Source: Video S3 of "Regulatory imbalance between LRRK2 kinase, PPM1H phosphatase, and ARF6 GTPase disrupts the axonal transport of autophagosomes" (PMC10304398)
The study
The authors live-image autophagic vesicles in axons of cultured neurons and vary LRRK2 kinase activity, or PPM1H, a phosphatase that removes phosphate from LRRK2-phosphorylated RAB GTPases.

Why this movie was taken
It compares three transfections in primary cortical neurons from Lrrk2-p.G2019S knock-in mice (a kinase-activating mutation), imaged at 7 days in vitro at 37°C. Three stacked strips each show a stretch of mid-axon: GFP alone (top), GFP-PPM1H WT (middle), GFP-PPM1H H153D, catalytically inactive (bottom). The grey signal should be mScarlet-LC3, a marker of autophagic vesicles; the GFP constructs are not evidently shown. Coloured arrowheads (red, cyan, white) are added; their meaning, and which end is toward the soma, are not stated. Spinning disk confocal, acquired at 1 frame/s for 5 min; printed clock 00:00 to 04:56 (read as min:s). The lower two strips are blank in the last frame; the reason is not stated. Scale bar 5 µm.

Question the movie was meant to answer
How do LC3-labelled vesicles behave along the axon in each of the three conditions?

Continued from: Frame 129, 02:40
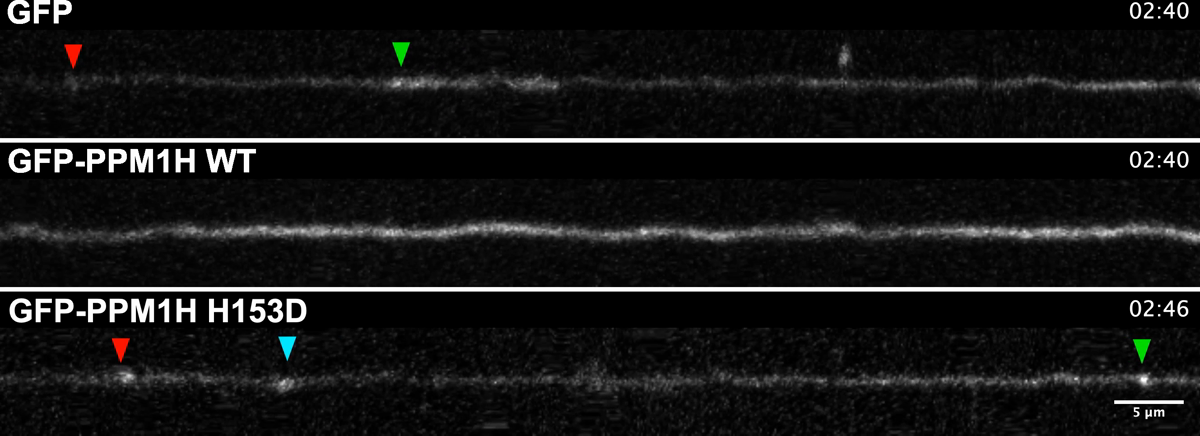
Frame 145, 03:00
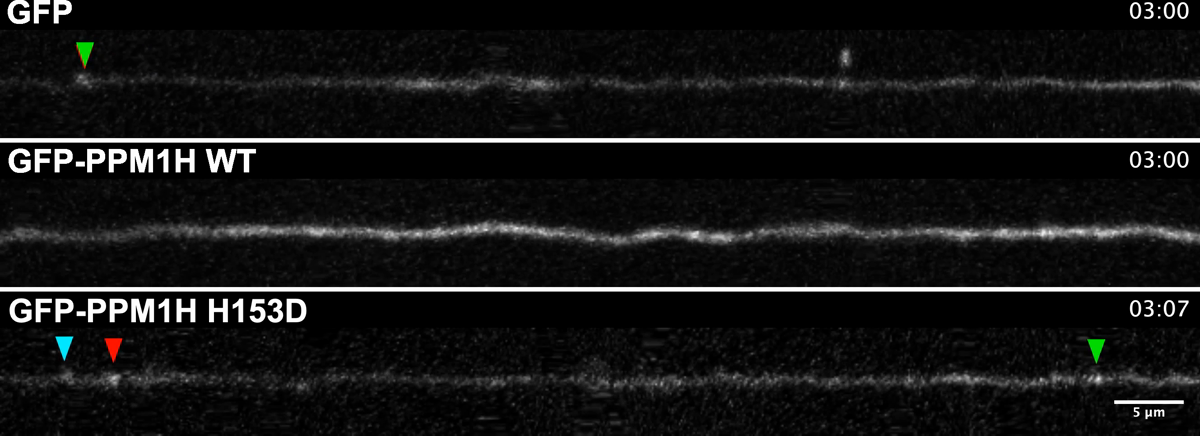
The H153D axon shows that a stalled LC3 vesicle need not block the track. The middle vesicle, held for much of the previous interval, runs about 16 µm by 03:03 on its strip's clock, in bursts up to nearly 2 µm/s. It merges with the leader's spot near 02:56, then a fainter spot emerges ahead and stalls. The brighter spot staying behind favours overtaking, probably on another microtubule, though swapped identities cannot be excluded. The leader itself drifts only about 1 µm forward, before the two meet, and then stays; the rear vesicle holds until about 03:03, then jumps over 3 µm.

In the GFP axon, the bright vesicle covers another 22 µm at about 1.1 µm/s, without visible reversal. The faint vesicle ahead backs toward it by nearly 3 µm until 02:53, then turns and moves forward while they are still over 2 µm apart. Contact therefore did not cause that switch; kinesin-to-dynein exchange is likelier. They overlap by 03:00, which does not establish fusion.

The PPM1H WT axon has no marked vesicle.

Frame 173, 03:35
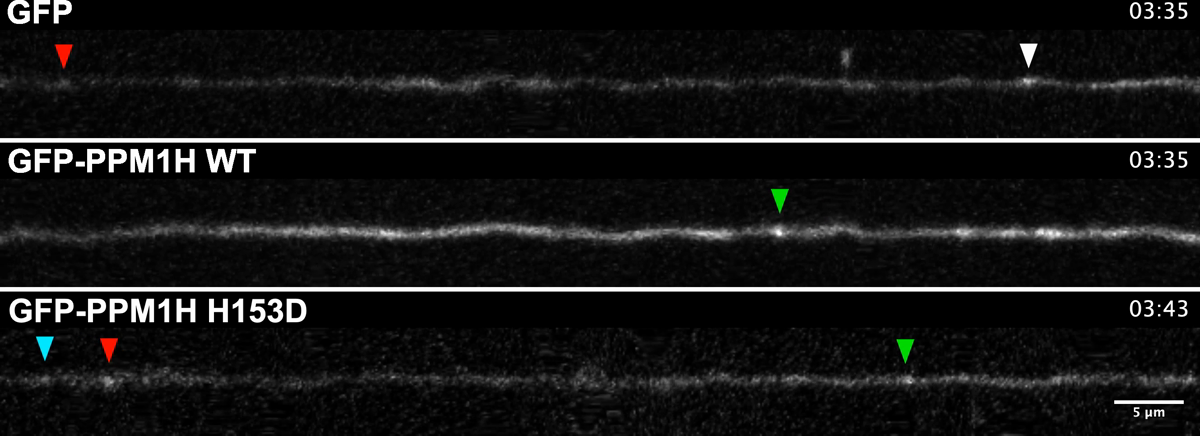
A third LC3 vesicle enters the PPM1H WT axon, and it shows that active phosphatase does not guarantee constant speed. It enters at 03:11 and travels at almost 2 µm/s, but falls to about 0.8 µm/s after 03:23 and only about 0.2 µm/s from 03:31 to 03:35, close to a stop. It still covers some 30 µm with no visible reversal, so dynein probably keeps control while fewer motors engage or the track becomes harder to follow.

In the GFP axon, the two overlapping vesicles separate by nearly 4 µm by 03:06, which argues against fusion. One leaves the field. The other advances about 3 µm after 03:11, then drifts back 1.5 µm by 03:35. A newcomer enters at nearly 2 µm/s, slows to about 0.5 µm/s and has almost halted by 03:35.

In the H153D axon, the rear vesicle finally runs almost 14 µm, then halts for 18 s, so its earlier hold was reversible. The vesicle that had probably overtaken backs up over 2 µm toward its still-parked neighbour, then recovers within 6 s, probably through opposed motors.

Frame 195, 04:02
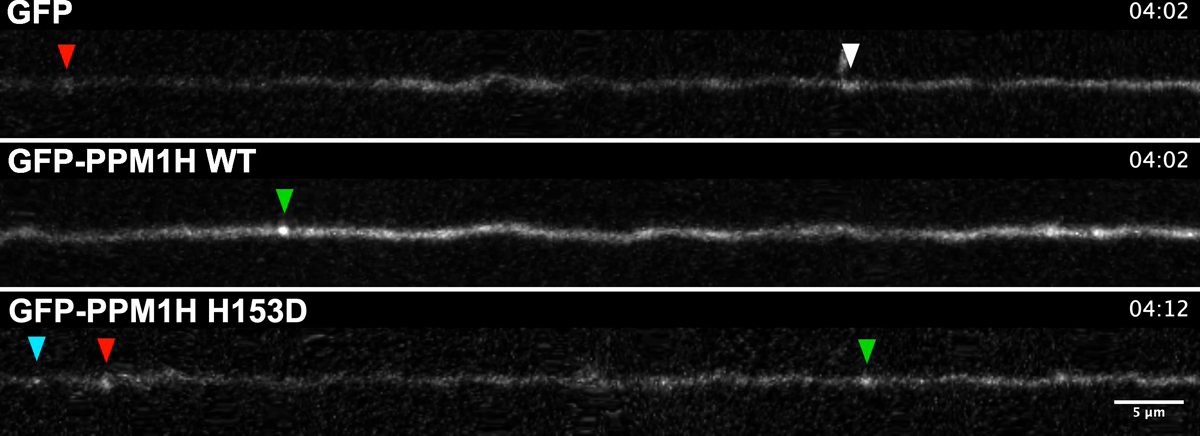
The PPM1H WT vesicle regains fast, probably dynein-led travel, but now shows stops and one small step back. It covers about 36 µm in 27 s, accelerating to about 3 µm/s by 03:41. It then stops for some 2 s from about 03:47, and again loses speed from about 03:52 to 03:57, slipping back almost 1 µm near 03:56 before resuming at up to 3 µm/s. Active phosphatase therefore abolishes neither pausing nor reversal here; what stands out is how briefly and how little this vesicle is held back.

In the GFP axon, the newcomer backs up nearly 2 µm by 03:43, well above localization error and probably a motor exchange, then runs forward, gaining about 13 µm overall and coming to rest beside the small LC3-positive projection around 04:01. The far vesicle stays parked.

In the H153D axon, the rear vesicle remains halted until about 04:09, over 40 s in all, then moves about 3 µm. The faint leading vesicle advances about 1.7 µm by 03:57 and gives back over 1 µm, probably through opposed motors, while its neighbour stays put.

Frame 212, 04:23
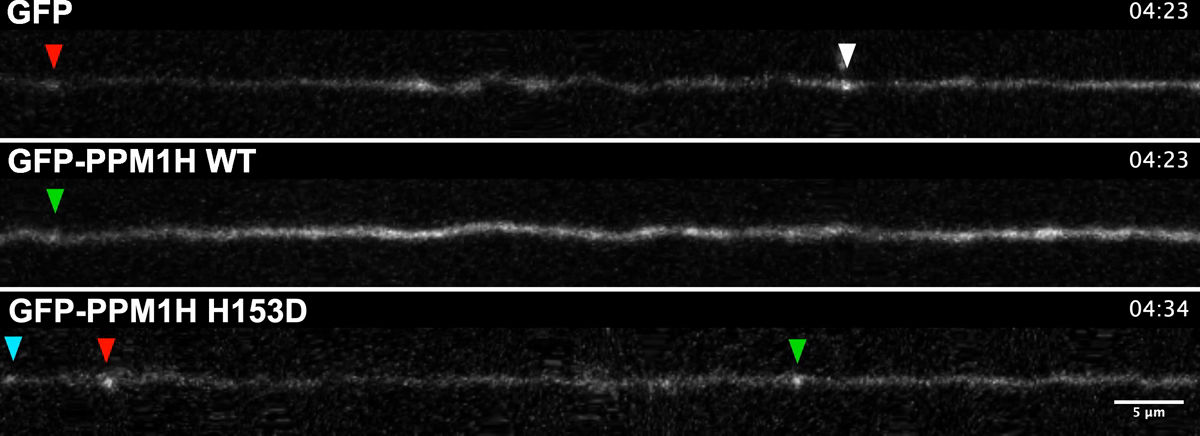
The three axons again differ mainly in how long LC3 vesicles stall. The PPM1H WT vesicle's fast resumption is brief. It now covers about 17 µm in 21 s, dropping to 0.4 to 0.5 µm/s twice with a burst near 2 µm/s between them, but shows no clear reversal or prolonged stop in this stretch. Dynein probably keeps control while the number of engaged motors, or the load, fluctuates.

In the GFP axon, the newcomer is now parked beside the small LC3-positive projection, staying within a few tenths of a micrometre. The far, faint vesicle slips back less than half a micrometre, close to localization error, then gains over 1 µm after 04:16.

In the H153D axon, the rear vesicle first backs up at least 1 µm between about 04:14 and 04:18 on its strip's clock, then creeps and bursts forward, a net 5 µm by 04:34, so opposed motors probably act on it too. The faint leader drifts back about 0.7 µm, then advances over 2 µm after 04:22, probably another motor exchange, while its neighbour stays fixed.

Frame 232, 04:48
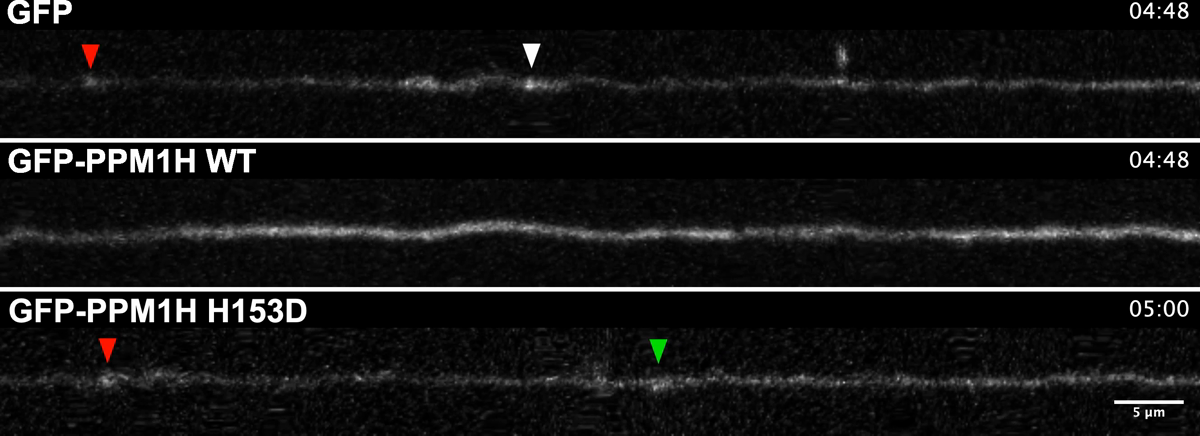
The GFP axon shows that neighbouring LC3 vesicles can move in opposite directions at the same moment. The parked vesicle is released after 04:27 and covers over 22 µm at about 1.1 µm/s on average, nearly stopping for about 3 s around 04:42 before recovering. Meanwhile the far, faint one, which had just advanced, backs up about 2.5 µm by 04:36 and then holds. Both motor types must therefore be usable in the same axon, so control is probably set on each vesicle. A small LC3-positive feature stays beside the axon where the parked vesicle had sat; if it is a side branch, local microtubule disruption could have caused that stall as well as kinesin.

The PPM1H WT vesicle leaves the field by 04:27, completing the second full crossing of this axon despite its pauses.

In the H153D axon, the rear vesicle advances about 10 µm in 26 s, with its slow stretch between two faster phases. The faint leader exits, while its neighbour stays fixed, so stalling remains vesicle-specific.

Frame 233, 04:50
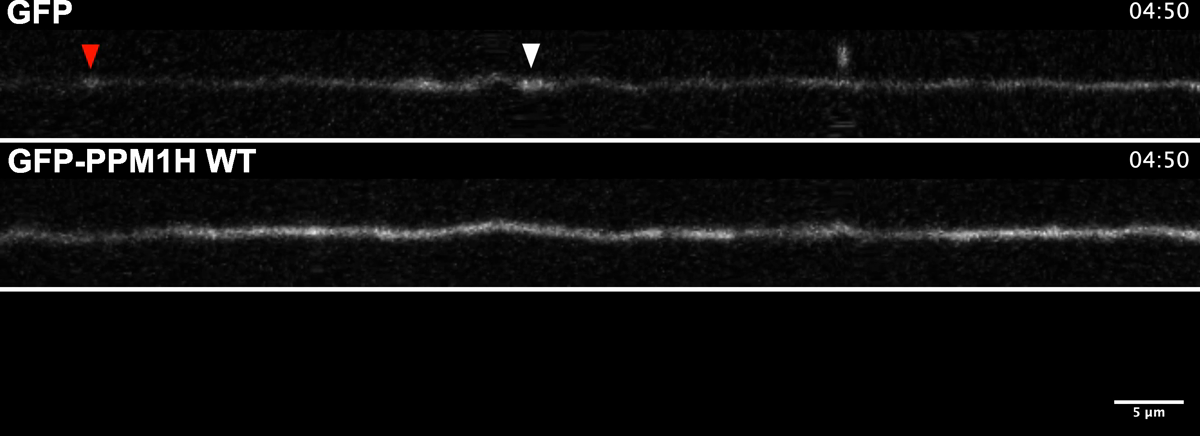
The released LC3 vesicle in the GFP axon has halted again, at least briefly. After its run of over 22 µm at about 1 µm/s, it shifts by no more than 0.3 µm in the last step, near localization error. The faint vesicle further along also holds after its earlier backward move. A stop this short could be motor disengagement or balanced kinesin and dynein, and so brief a view cannot separate them. The small LC3-positive feature remains beside the axon where the travelling vesicle had been parked, so that feature did not leave with it, and a local obstacle there remains possible.

The PPM1H WT axon has no marked vesicle, and its diffuse LC3 shows nothing that can be followed over so short a step.

The H153D axon is no longer shown, most likely because its recording ended: its own clock had already reached 05:00. The blank strip therefore says nothing about the axon's health or its vesicles, one of which was still parked when last seen.

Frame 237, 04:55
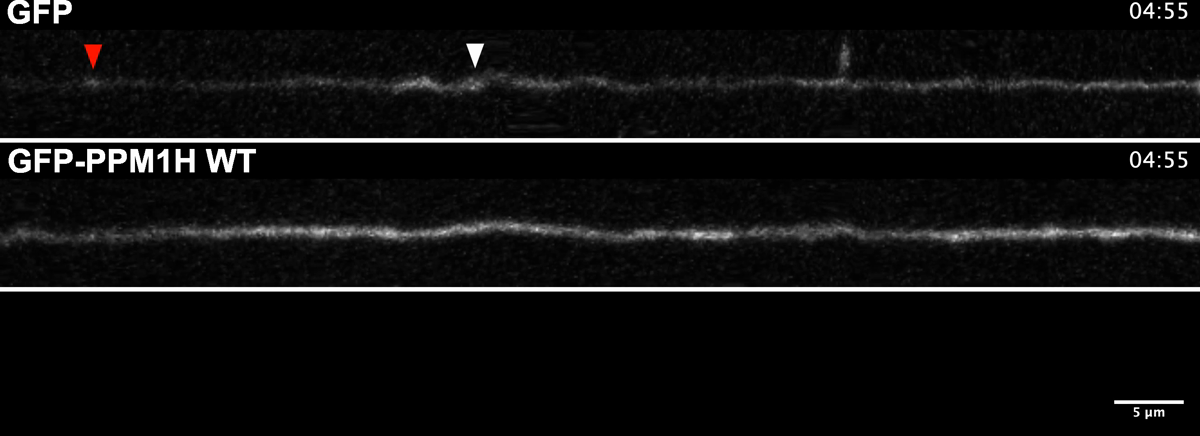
The halt in the GFP axon turns out to be a brief pause. The LC3 vesicle holds to within a few tenths of a micrometre until 04:52, about 4 s of stalling in all, then covers roughly 2 µm by 04:53 and another 2 µm by 04:55, in the same direction as before. Such a quick restart at 1 to 2 µm/s suggests that its motors, probably dynein, stayed with the vesicle and re-engaged, or briefly lost to kinesin without being pulled backward. Its LC3 spot is hard to tell from the soluble signal around 04:52, so the restart is timed only to about a second. The faint vesicle ahead shifts about 0.2 µm, below localization error, so release is again specific to one vesicle.

The small LC3-positive feature now seems to reach the axon shaft, which fits a side branch, though its signal flickers.

The PPM1H WT axon still has no marked vesicle.

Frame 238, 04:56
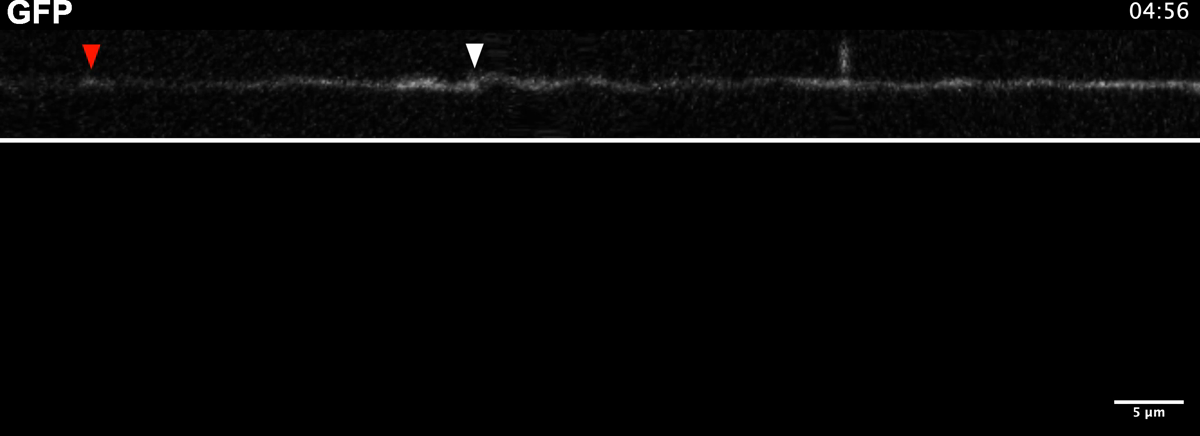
The travelling LC3 vesicle in the GFP axon is again not advancing: after roughly 2 µm in the preceding step, it shifts by less than 0.1 µm in this last second. One second cannot tell a new stall from a momentary lapse in dynein pulling. The faint vesicle ahead also holds, within localization error, and the probable side branch remains where it was. The PPM1H WT strip has gone blank, most likely because its recording ended, so this says nothing about the axon.

Taken together, three vesicles ran out of the PPM1H WT axon, two of them across its whole visible length, with holds of only a few seconds and one step back of almost 1 µm, all on the third. Those in the GFP and H153D axons ran as well, but stalled for tens of seconds and backed up further and more often. That fits active phosphatase lowering phospho-RAB and so kinesin's opposition to dynein. With one axon per condition and neither phospho-RAB nor motors imaged, it remains an illustration rather than proof.

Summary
Axonal autophagosomes carry cargo along microtubules, usually toward the soma. Other work suggests that hyperactive LRRK2 raises phospho-RAB levels, recruits JIP4 and activates kinesin against dynein, adding pauses and reversals (PMC12312394); PPM1H removes the phosphate.

Net LC3 vesicle movement is mostly in one direction in all three axons, probably somaward. With PPM1H WT, one vesicle already in the field exits by about 00:17 at some 2.4 µm/s. A second crosses from about 00:50 to 01:31 at about 2 µm/s. A third takes from 03:11 to about 04:26, slowing repeatedly, stopping for a few seconds and slipping back almost 1 µm near 03:56.

In the GFP axon, vesicles park, escape and reverse: a bright one backs up and snaps forward near 01:08, then runs about 32 µm between 02:02 and 02:40 with a 7 s stop. A faint one starts a retreat at about 02:37, over 2 µm by 02:40.

In the H153D axon, one vesicle travels about 18 µm by 00:41, then advances only about 3 µm in the next 4 min, with back-and-forth steps up to 1.5 µm. Another is held for over 2 min (00:49 to 03:03 on its own clock) before running. A third keeps moving in bursts.

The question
The movie answers partly. Marked PPM1H WT vesicles move persistently: they spend almost none of their time below 0.1 µm/s, against roughly a quarter to a half with GFP and a third to two thirds with H153D. They are not free of stops or reversals (03:31 to 03:57), but the holds last seconds. GFP and H153D vesicles also run, but stall for tens of seconds and back up further (GFP 01:06, 02:40 and 03:43; H153D 01:24, 02:46 and 04:17 on its own clock). This fits a need for phosphatase activity to keep transport steady. I cannot call it clear: there is one axon per condition and few WT vesicles, some spots are faint enough to depend on the arrowheads, and phospho-RAB, JIP4 and motors are not imaged. Polarity is also unstated, so "retrograde" is inferred.

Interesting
1. LC3 vesicles meet without lasting fusion. A GFP pair shares one spot from about 01:42, then separates by 02:15; an H153D vesicle probably overtakes a parked one near 02:56. They may use different microtubules. Separation is fairly certain, identity less so. Two-colour photoconversion and super-resolution tracking would test this.

2. A GFP-axon vesicle stays parked from about 04:01 until 04:27 beside a small LC3-positive projection, present since 00:00. A branch could disturb microtubules and stall cargo. My confidence is low: the earlier bright vesicle only slowed there for a few seconds around 02:01, and most stops happen elsewhere. Microtubule and membrane labels, with pauses mapped against branches in many axons, would test it.

3. Two broad, dim, unmarked LC3 enrichments, each about 3 µm long, travel some 40 µm along the PPM1H WT axon at a steady 0.8 to 0.9 µm/s (about 01:10 to 01:56 and 01:38 to 02:36), in the vesicles' direction but without their pauses. They may be groups of small cargoes, or the axon widening around a large organelle with little LC3 on its membrane. The movement is clear, its nature unknown. A cytosolic fill and membrane dye imaged with LC3 and LAMP1 would show whether volume or vesicles are moving.

